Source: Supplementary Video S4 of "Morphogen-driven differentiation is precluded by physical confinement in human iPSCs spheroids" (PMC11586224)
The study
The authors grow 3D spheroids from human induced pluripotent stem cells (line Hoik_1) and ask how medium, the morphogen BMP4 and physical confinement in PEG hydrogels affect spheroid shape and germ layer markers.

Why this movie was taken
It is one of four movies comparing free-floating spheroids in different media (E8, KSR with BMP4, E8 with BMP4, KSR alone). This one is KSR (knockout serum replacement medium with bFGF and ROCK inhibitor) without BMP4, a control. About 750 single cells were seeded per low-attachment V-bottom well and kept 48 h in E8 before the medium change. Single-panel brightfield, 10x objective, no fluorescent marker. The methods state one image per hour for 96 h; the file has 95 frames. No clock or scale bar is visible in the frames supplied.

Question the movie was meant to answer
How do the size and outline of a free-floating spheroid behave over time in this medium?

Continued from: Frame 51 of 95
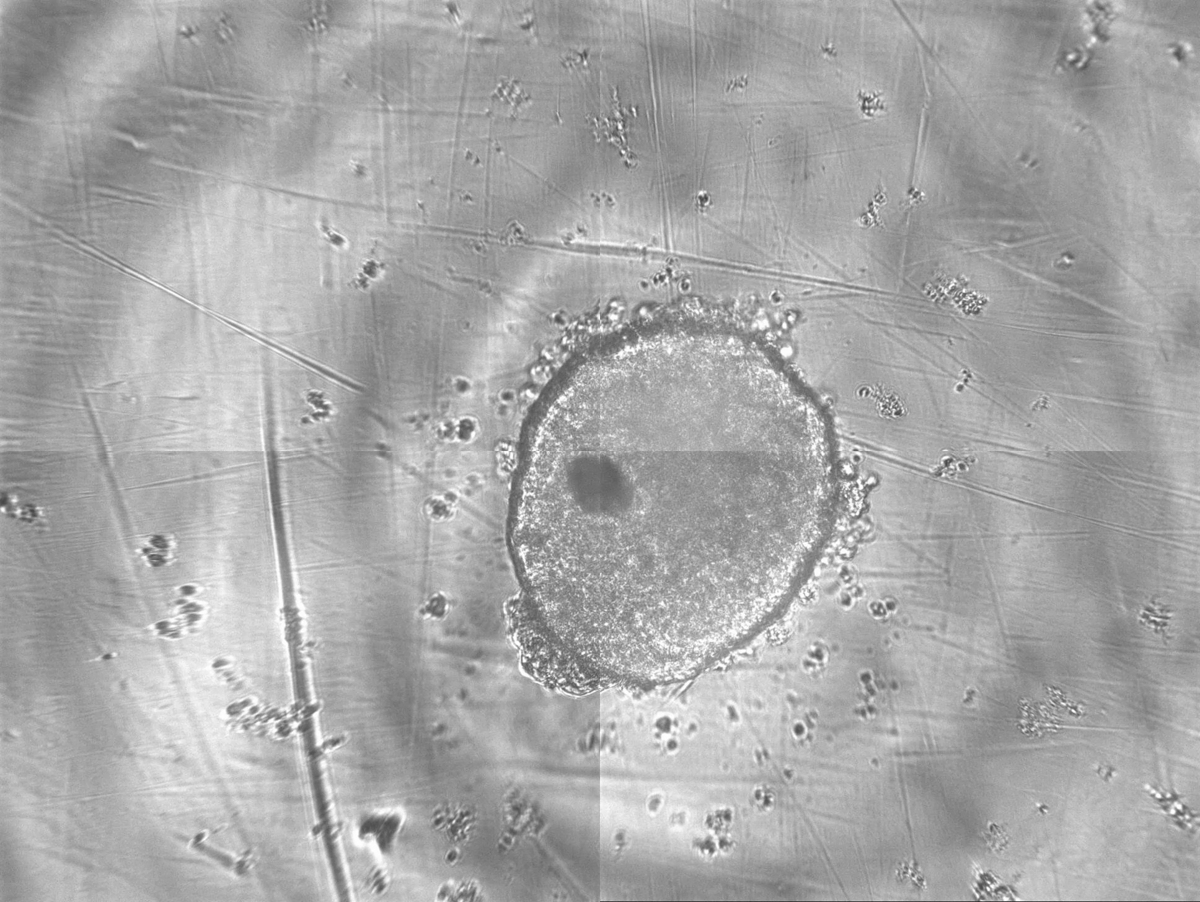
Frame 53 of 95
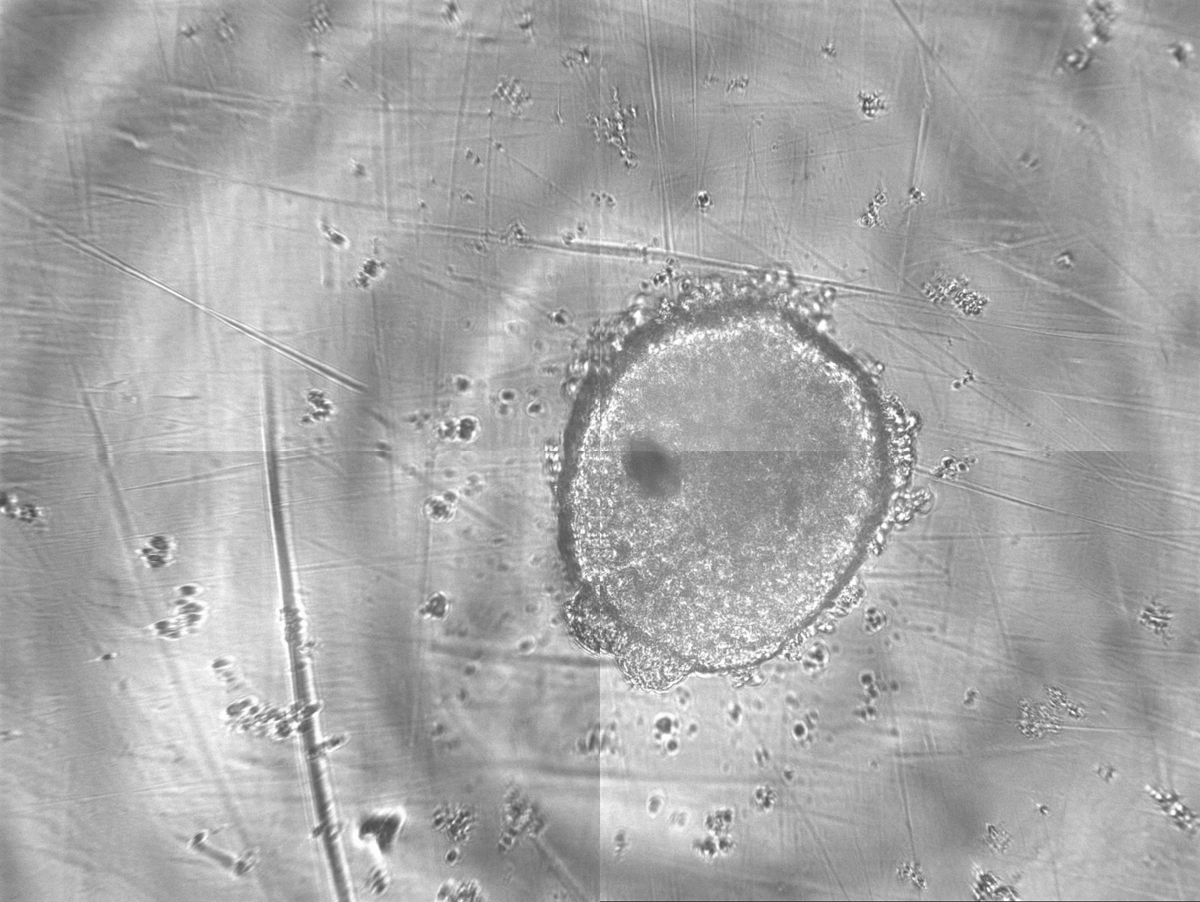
The spheroid keeps travelling as one cohesive body, still away from the lobe side and slightly faster in the second hour. Loose cells on the well floor hold still, so bulk sliding with some rolling remains likelier than coordinated crawling. The lobe and the opposite flank's clumps advance a little farther around the margin in the same sense, by perhaps 10 degrees, while the dark patch mostly follows the body's translation. Tilt or some internal slippage could explain that mismatch.

Rounded cells come away at the trailing flank, confirming weak attachment, while the leading margin reaches a previously separate floor clump. Marginal cells may therefore be collected as well as shed, although simple overlap would look similar.

Projected area barely changes, so two hours of movement give no clear sign of growth. The lobe stays granular and rimless; its apparent split into two bumps is unreliable because it crosses the stitching seam. The rim thickens mainly on the trailing and upper flanks, which fits tilt at least as well as the compaction suggested earlier.

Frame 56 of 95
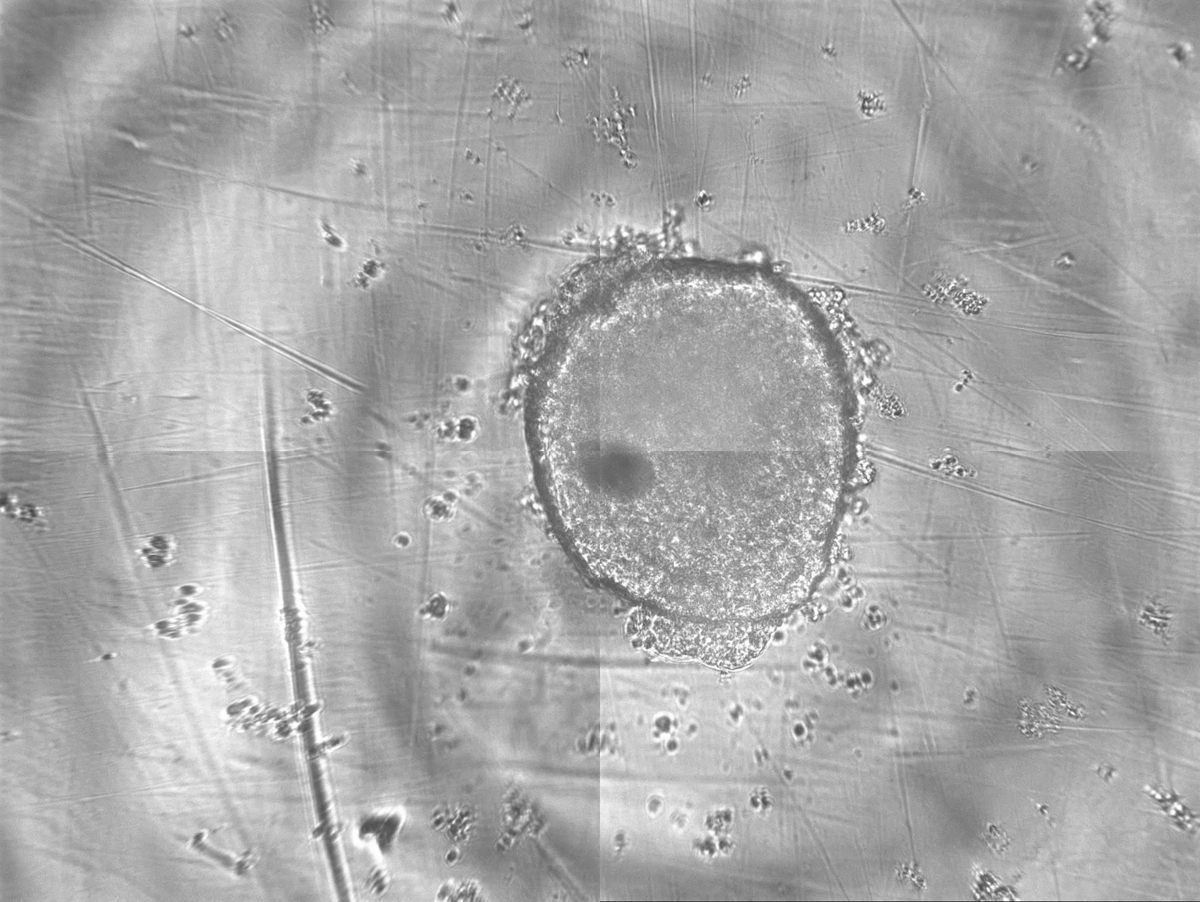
The spheroid is turning nearly as a rigid body, and this is now the clearest evidence for it. Over three hours the lobe, the clumps on the opposite flank and the dark patch all travel around the margin in the same sense, each by roughly 30 degrees, fastest in the final hour. The patch's lag that I took as tilt or internal slippage has largely gone, so the patch is probably embedded tissue carried with the body.

Travel is uneven: the body first moves away from the lobe, barely shifts in the second hour, then slides toward the patch side while most floor cells stay put. Changing direction fits passive rolling or sliding in the V-bottom better than directed crawling, though the driving force is unknown.

The lobe, now clear of the seam, is one broad granular cap with a scalloped edge outside the body's rim. It stays attached without being absorbed. A clump trails loosely off the flank opposite the patch. Projected area rises by roughly 5-10%, and is now about 13% above its value ten hours ago. Growth is the simplest reading, though a changed viewing angle could add to the outline over these three hours.

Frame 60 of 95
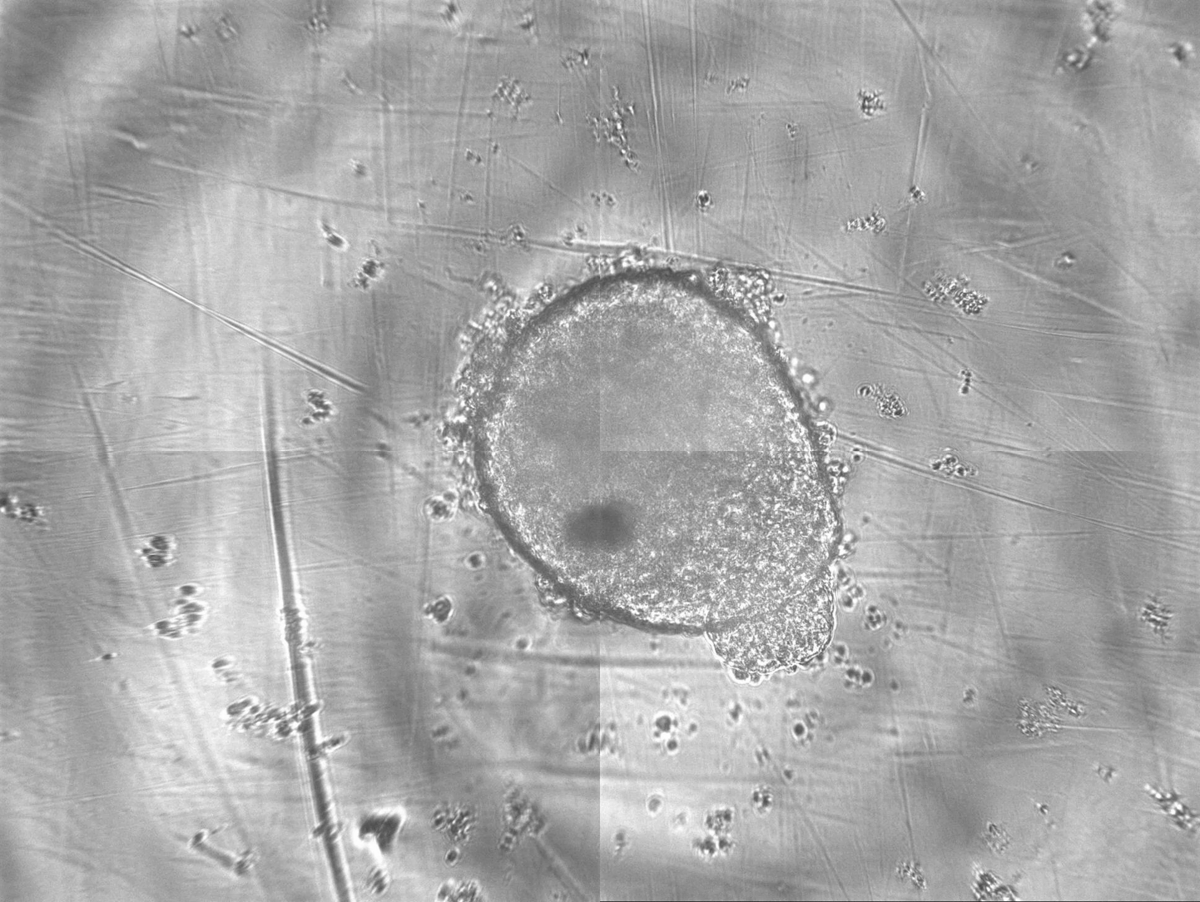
The spheroid keeps turning as a nearly rigid body while it slides toward its patch-side flank. Over four hours the lobe, the dark patch and the attached clumps on the far flanks all swing around the margin in the same sense, by roughly 30 degrees, with the largest step in the last hour. Shared motion with uneven steps still fits passive rolling or sliding in the well, though asymmetric weight or uneven cell traction could contribute.

The lobe now projects farther and is narrower, with a sharp notch on the patch side. On its other side its edge runs almost straight into the body, which tapers toward it, and only a faint line marks its base. Lobe and body are therefore probably continuous tissue, although a changed viewing angle could produce the same profile.

A small clump beside the withdrawing flank stays on the floor, so it was touching rather than firmly attached. Projected area stays level over these four hours.

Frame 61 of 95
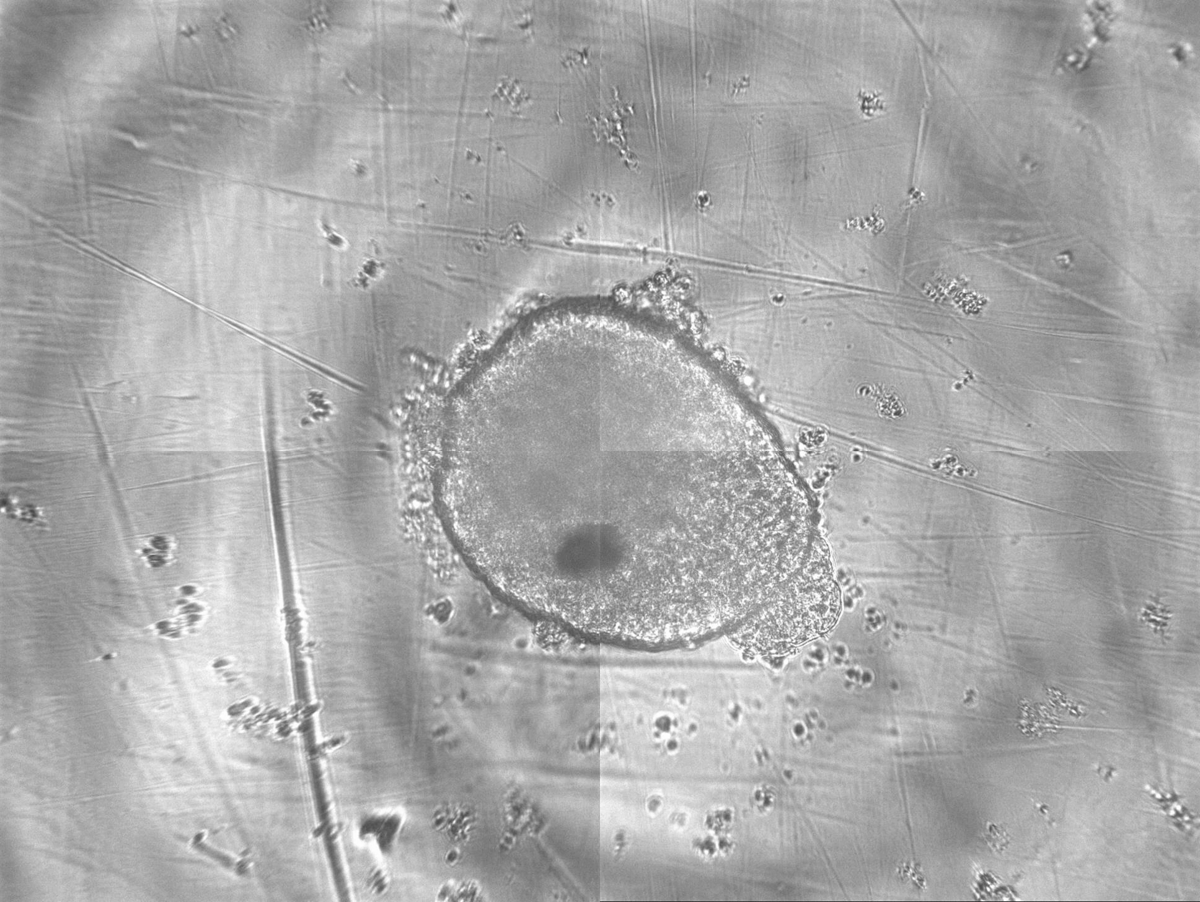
The spheroid makes one of its quicker turns while still behaving as a single cohesive body. In about an hour the lobe and the clumps on the two far flanks all swing in the same sense as before by roughly 15-20 degrees, and the embedded dark patch follows by slightly less. The body also slides away from the flank opposite the patch, so passive rolling or resettling in the well remains likelier than cell crawling.

The lobe now projects less and hugs the flank as a broader cap, and the body's rim is visible again across part of its base. Such a quick change alongside rotation is more probably a new viewing angle than retraction, so the narrow, prominent profile at frame 60 was probably not outgrowth.

A round cell and small clumps stay behind as the flank withdraws, while the leading margin moves over or against floor cells; overlap does not show that they have joined. Projected area gives no clear sign of growth.

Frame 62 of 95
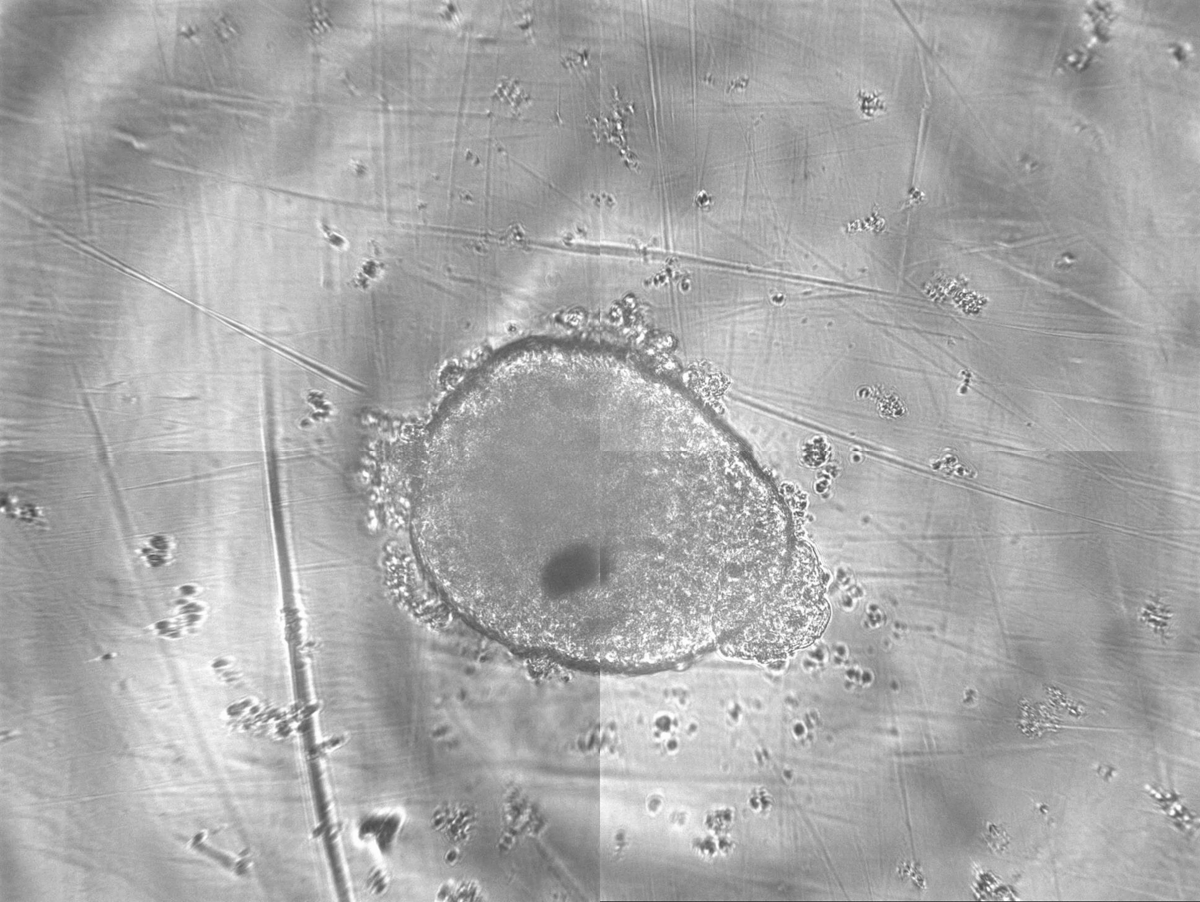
The spheroid swings about its lobe end while the rest of the body keeps sliding toward its patch-side flank. In roughly an hour the far margin withdraws clearly, yet the lobe's outer edge barely moves. The lobe, the embedded patch and several attached clumps all turn around the body by only about 5-10 degrees, less than in the previous interval. Rotation combined with sliding could by itself keep the lobe nearly still, but weak adhesion of the lobe to floor cells, acting as a pivot, remains possible.

The lobe now stands farther out, with a clearer junction against the body. Because the body shifted and turned in the same hour, a changed profile is likelier than new outgrowth.

On the withdrawing flank, one clump splits: a few rounded cells stay on the floor while larger pieces travel with the spheroid, so cohesion varies within this loose coat. Projected area shows no growth and may fall slightly, probably from tilt.

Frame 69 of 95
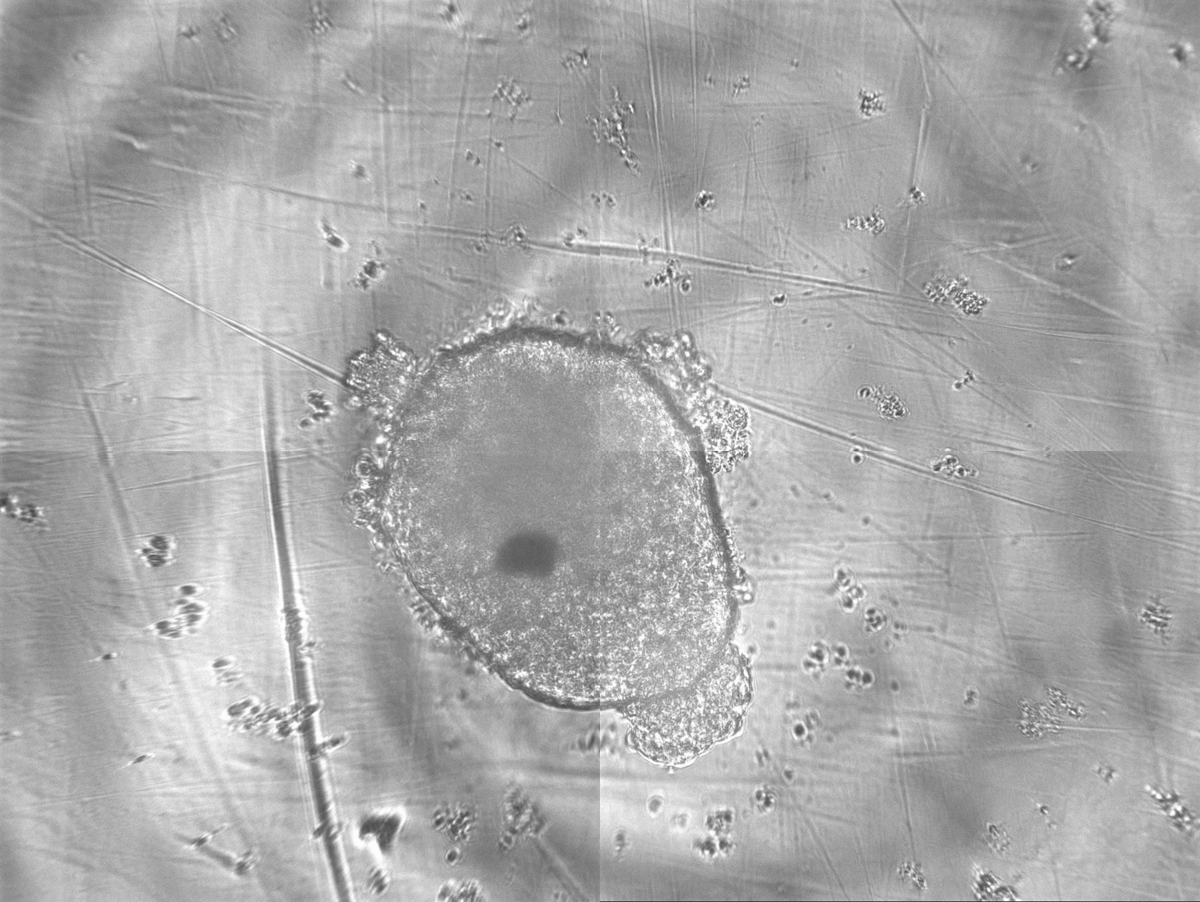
The spheroid stops turning and then turns back, still as one cohesive body. For about three hours the body slides with little turn; over the next four the lobe, the embedded patch and the clumps on the far flanks all swing by about 25 degrees in the opposite sense to the previous turn. A reversal that carries every landmark together fits an unanchored body rocking or resettling in the V-bottom better than steady, cell-driven rotation, although changing traction is not excluded. The lobe's tip sweeps well across the well floor, which weakens my suggestion that it was held there by adhesion.

The patch keeps roughly its angle to the lobe, so it is turning with the body. It also lies deeper inside the margin, so the spheroid is probably tilting as well as spinning, or tissue is growing outside the patch.

The lobe keeps its granular texture but gains a notch on each side, with a faint body rim crossing its base. It stays attached without blending into the body; viewing angle and local outgrowth cannot be separated. Projected area rises by about a tenth, which growth could explain, though the elongated body settling flatter would also enlarge its outline. One floor clump beside the withdrawing flank disappears within three hours, so loose cells there can also drift.

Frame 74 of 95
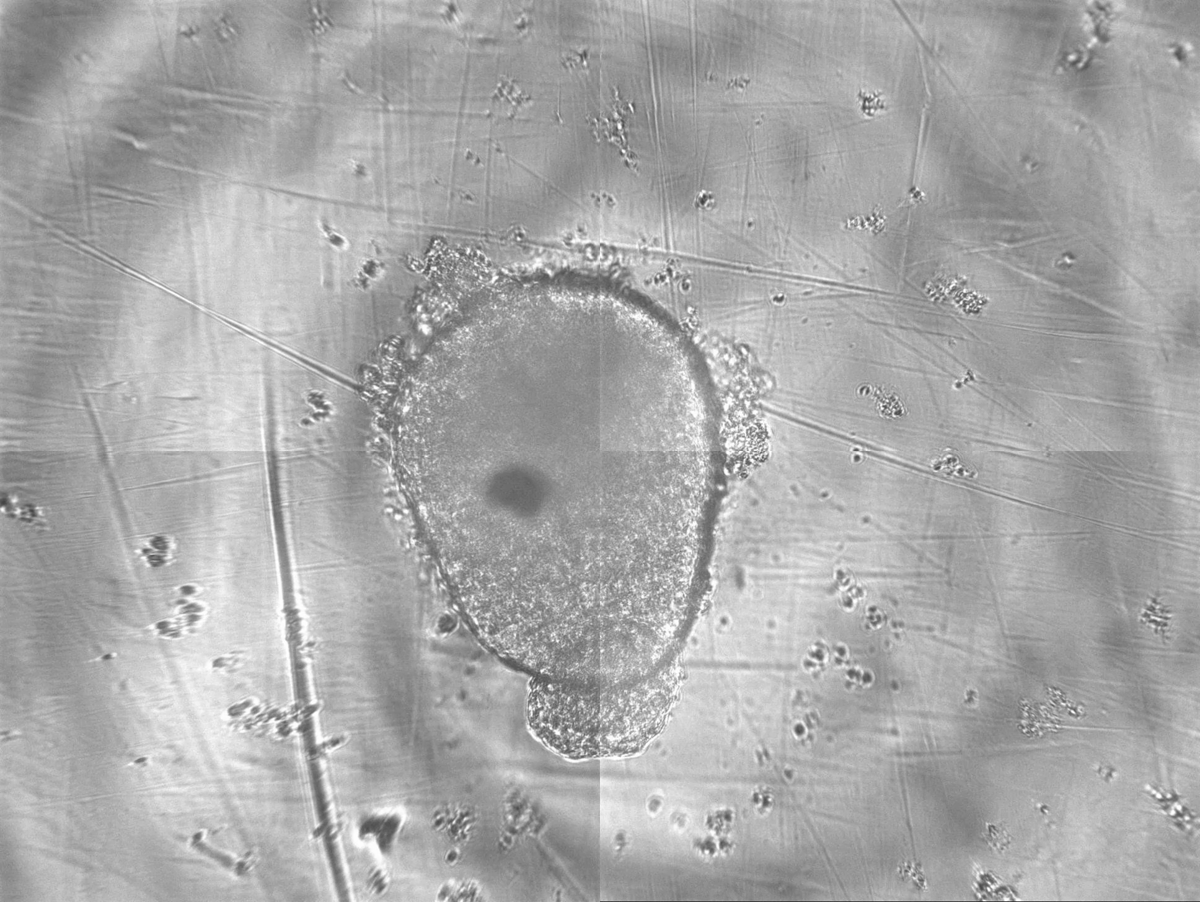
The spheroid turns in the same sense for another five hours, still as one cohesive body. The lobe and the clumps on the far flanks swing around it by roughly 15-20 degrees: little in the first hour, a larger step in the second, then smaller ones. Meanwhile the body slides away from the lobe end. Because the lobe sweeps sideways with this turn, passive rolling or resettling in the well still fits better than a fixed adhesive anchor.

The lobe now caps the narrow end of a pear-shaped body, notched on both sides, with the body's rim crossing its base. It keeps this separation through the turn, so it is probably a distinct, less compact tissue region, although overlap at different heights could also draw that line.

The dark patch stays deep inside the outline, so its earlier marginal position probably reflected viewing angle, growth around it, or both. A rounded cell stays on the floor as the nearby flank withdraws. Projected area shows no clear growth.

